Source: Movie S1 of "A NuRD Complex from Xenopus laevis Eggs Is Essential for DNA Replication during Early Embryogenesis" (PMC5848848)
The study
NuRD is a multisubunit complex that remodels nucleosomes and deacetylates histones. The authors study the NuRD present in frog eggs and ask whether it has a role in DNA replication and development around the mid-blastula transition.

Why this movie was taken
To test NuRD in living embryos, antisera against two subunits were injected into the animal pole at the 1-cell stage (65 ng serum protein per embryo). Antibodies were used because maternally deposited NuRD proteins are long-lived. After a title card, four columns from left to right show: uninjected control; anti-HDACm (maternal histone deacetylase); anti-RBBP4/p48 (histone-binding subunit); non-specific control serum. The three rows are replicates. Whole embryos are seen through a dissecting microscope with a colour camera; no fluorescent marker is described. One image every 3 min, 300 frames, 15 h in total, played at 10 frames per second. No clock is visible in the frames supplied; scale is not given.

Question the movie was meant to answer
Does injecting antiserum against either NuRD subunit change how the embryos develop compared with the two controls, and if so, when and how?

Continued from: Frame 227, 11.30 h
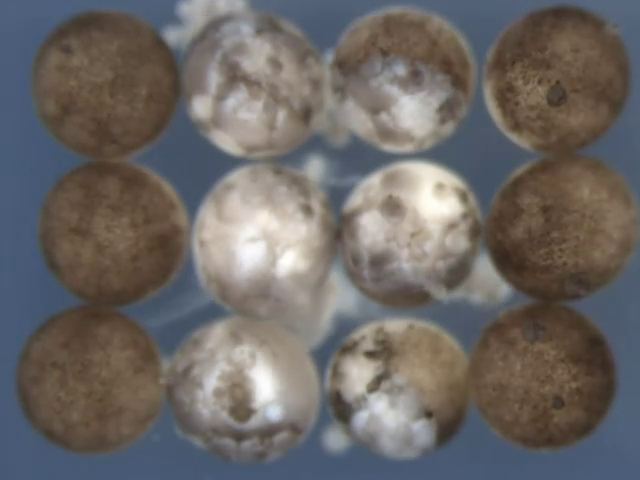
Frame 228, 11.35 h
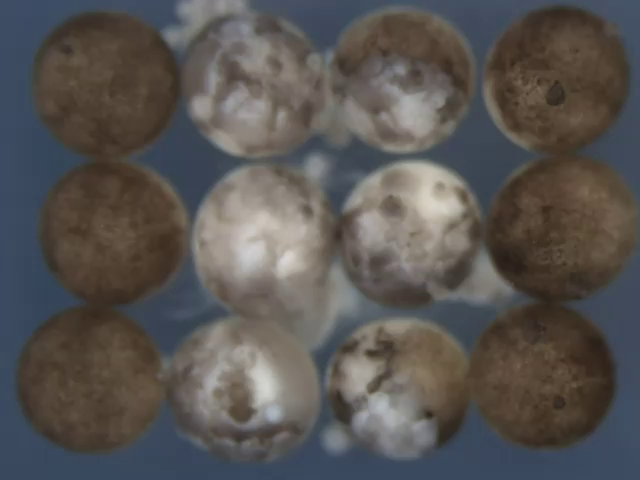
The antiserum embryos do not fail measurably further in these three minutes. In the tilted anti-RBBP4 embryo, the two openings stay separated by the same dark pigment clumps, and the rounded white cells or fragments keep their places beside the continuous, finely divided flank. That fits breaches that now spread over tens of minutes, probably because the initial pressure has been released and further loss depends on slower cell detachment and death. The plume from the middle anti-RBBP4 embryo and the stream from the middle anti-HDACm embryo also persist, while faint wisps of shed material nearby thin out, probably by drifting or dispersing.

The control sheets remain closed; the dimming shared by all twelve embryos is illumination. Small dark spots persist in the control-serum embryos without opening into pale breaches. If these are failing cells or injection scars, a normally divided epithelium seems able to contain them, whereas the undersubdivided sheets could not contain their damage.

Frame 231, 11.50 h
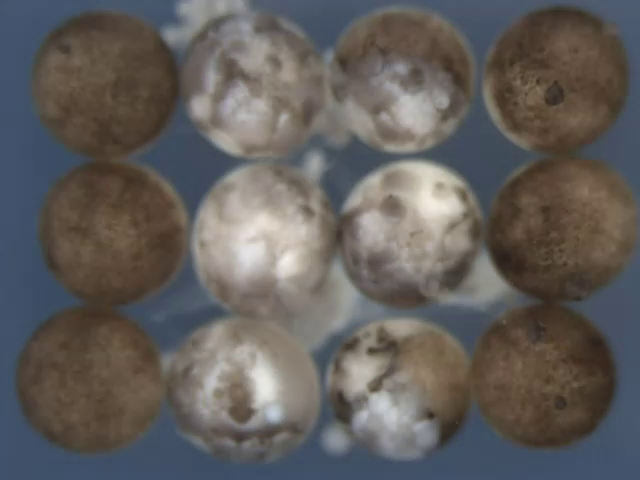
The antiserum embryos are now mostly shedding and dispersing damaged cells, with little fresh tearing. The stream from the middle anti-HDACm embryo loses its sharp-edged tongue between 11.40 and 11.45 h and becomes a broader, fainter haze, probably as membranes outside the envelope fail and release yolk, although drift or defocus could contribute. The plume from the middle anti-RBBP4 embryo shifts and changes shape without clearly growing, as loose, stringy debris would.

In the top anti-RBBP4 embryo, a round body at the edge of the breach becomes more sharply outlined by 11.50 h. It is probably a detached, swollen cell or fragment, so some membranes still hold inside the embryo. The tilted anti-RBBP4 embryo keeps its two openings and its finely divided flank.

All six control sheets stay closed. The pebbled patches in the control-serum embryos look clearer, but this could be focus or lighting as easily as changing cell contours.

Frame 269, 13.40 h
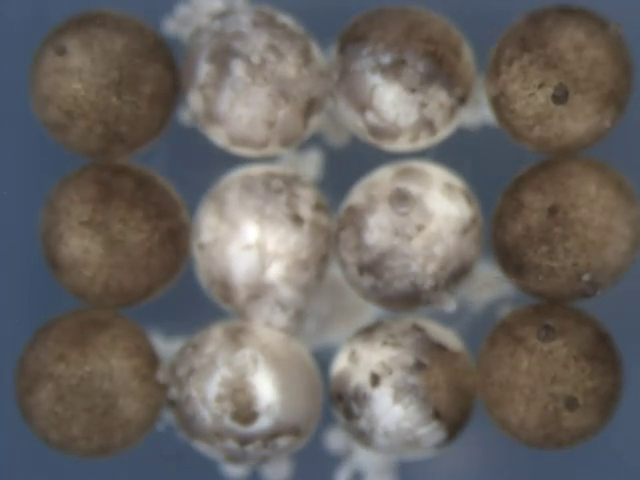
The tilted anti-RBBP4 embryo now loses part of its well-divided flank. Its two openings merge as the pigment between them breaks into isolated clumps by 12.15 to 12.45 h, and the edge of the smooth flank turns dark and mottled, leaving a narrower strip by 13.40 h. The lull at 11.50 h was therefore temporary. Because these cells cleaved nearly normally, they are probably bystanders pulled apart or killed after the seal was lost, although a delayed effect of low-dose antibody is possible.

Shedding also spreads. The round bodies in the top anti-RBBP4 and bottom anti-HDACm embryos persist until 12.45 h, then disappear or move by 12.75 h as material emerges at both embryos' margins, which suggests escape of swollen cells or fragments. The middle anti-RBBP4 embryo loses more of its dark pigmented sheet.

All six control caps remain closed. Some control-serum dark spots round up without breaching, consistent with an epithelium confining or extruding a few failing cells. Gastrulation remains unseen.

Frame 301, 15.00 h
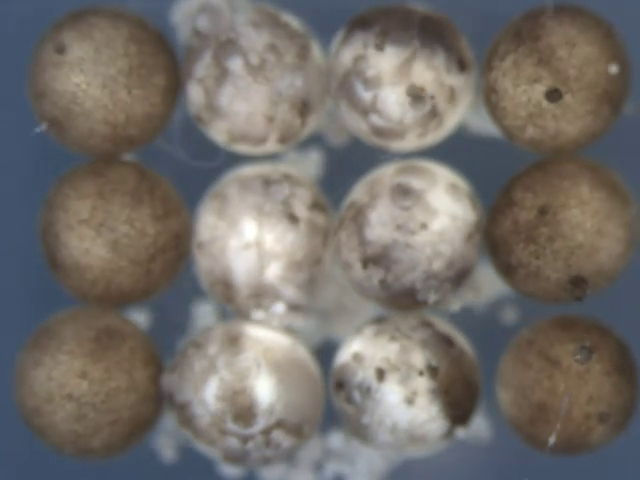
The antiserum embryos go on losing surviving tissue to the end, while all six control caps remain closed. In the tilted anti-RBBP4 embryo, the well-divided flank darkens and narrows, and small white bodies emerge at its lower edge from about 13.6 h, one settling into a bead by about 14.0 h; the cells are probably contracting and retracting from the wound while loose cells or fragments leave it. The top anti-RBBP4 cap darkens and retracts gradually, then pulls back more abruptly between 14.75 and 15.00 h, when a pigmented clump appears within the exposed area. Stored actomyosin could drive such contraction in dying tissue, so movement need not mean recovery.

One dark body in the middle control-serum embryo protrudes at the margin without a pale breach, favouring extrusion of failing cells. The bottom one rolls as it shifts away from its neighbours from about 14.25 h: both dark spots move together across its surface, and paler tissue comes into view at the opposite margin. Known gastrulation movements redistribute weight and can rotate embryos, but passive drift remains possible.

Both antisera therefore cause early cleavage failure and later lethal disintegration, though control serum is not perfectly harmless. These surface views cannot establish failed DNA replication.

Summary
The early *Xenopus* embryo divides rapidly using maternal proteins, alternating DNA replication and mitosis until the mid-blastula transition. At 0.05 h all twelve embryos had four cells. Controls then cleaved about every half hour. Anti-HDACm embryos were already late at the third cleavage (about 0.5 h, against 0.25 to 0.4 h in controls), and by 1.95 h both antisera left large, uneven blastomeres; in one anti-RBBP4 embryo formed boundaries faded. At 4.35-4.40 h the largest anti-HDACm cells were roughly four cleavages behind; anti-RBBP4 embryos were mosaics that partly resumed dividing.

Uninjected cycles lengthened after about the twelfth cleavage, near 4.6 h, marking the probable mid-blastula transition. Caps with oversized cells failed after it. Giant cells first contracted and gathered their pigment, then white yolky cytoplasm was exposed. Anti-HDACm embryos opened from about 6.0 to 6.6 h, and anti-RBBP4 embryos from about 6.9, 7.8 and 9.9 h. Cells or fragments escaped in pulses, and beads outside probably burst. Loss later spread to better-divided neighbours, probably as bystanders of the broken epithelial seal. All six antiserum embryos had ruptured by 11.30 h, whereas all control caps stayed closed to 15 h.

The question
The movie clearly shows that either antiserum alters development. Compared with both controls, cleavage becomes late, incomplete and uneven by 0.5-1.95 h (giant cells at 4.35 h), followed by rupture and disintegration (7.75, 10.00 and 15.00 h). Anti-HDACm acts earlier and more uniformly. Control-serum embryos cleave slightly late, with coarser cells and more dark spots, but none ruptures.

It only partly answers how. The shared phenotype supports a NuRD requirement, and in the paper's companion movie antiserum to a third subunit, MBD3, given with a control morpholino, also ends in late failure while its anti-GFP controls stay closed. Both subunits tested here may serve other complexes, and rescue is not shown. DNA, cell cycle and antibody binding are invisible. Injected aphidicolin blocks early cycles (PMC5505860), so missed cleavages fit failed replication, but do not demonstrate it. Three embryos per treatment is few, and gastrulation is hidden in controls.

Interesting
First, the tilted anti-RBBP4 embryo is coarse on one flank and nearly normal on the other (4.35 and 7.75 h), and first breaks on its coarse flank (10.00 h). Unequal antibody inheritance is likely, with moderate confidence. Co-injected lineage tracer, antibody staining and EdU could test whether dose predicts missed divisions and replication.

Second, giant cells hold together for hours, then contract and fail an hour or more after control cycles begin to lengthen (6.30 h). In other work, damaged embryos run a maternal death programme around this transition, and dissociated cells lyse by osmotic shock unless the medium is slightly hypertonic (PMC2733083); contraction with whitening also occurs in necrotic frog eggs (PMC11121189). Confidence in a death programme here is low to moderate. Caspase reporters, Bcl-2, transcription inhibition and raised osmolarity would help separate these.

Third, dark spots persist without rupture in the control-serum embryos and, smaller, in the top uninjected one (10.00 and 15.00 h), and a contracting giant cell in the tilted anti-RBBP4 embryo is closed over by its neighbours without an immediate breach (between 6.30 and 7.30 h). A finely divided epithelium may confine or extrude failing cells; the uninjected spot shows that injection is not always needed. Confidence is low to moderate. Membrane and death markers, with laser killing of single cells in normal and coarse sheets, could test containment.

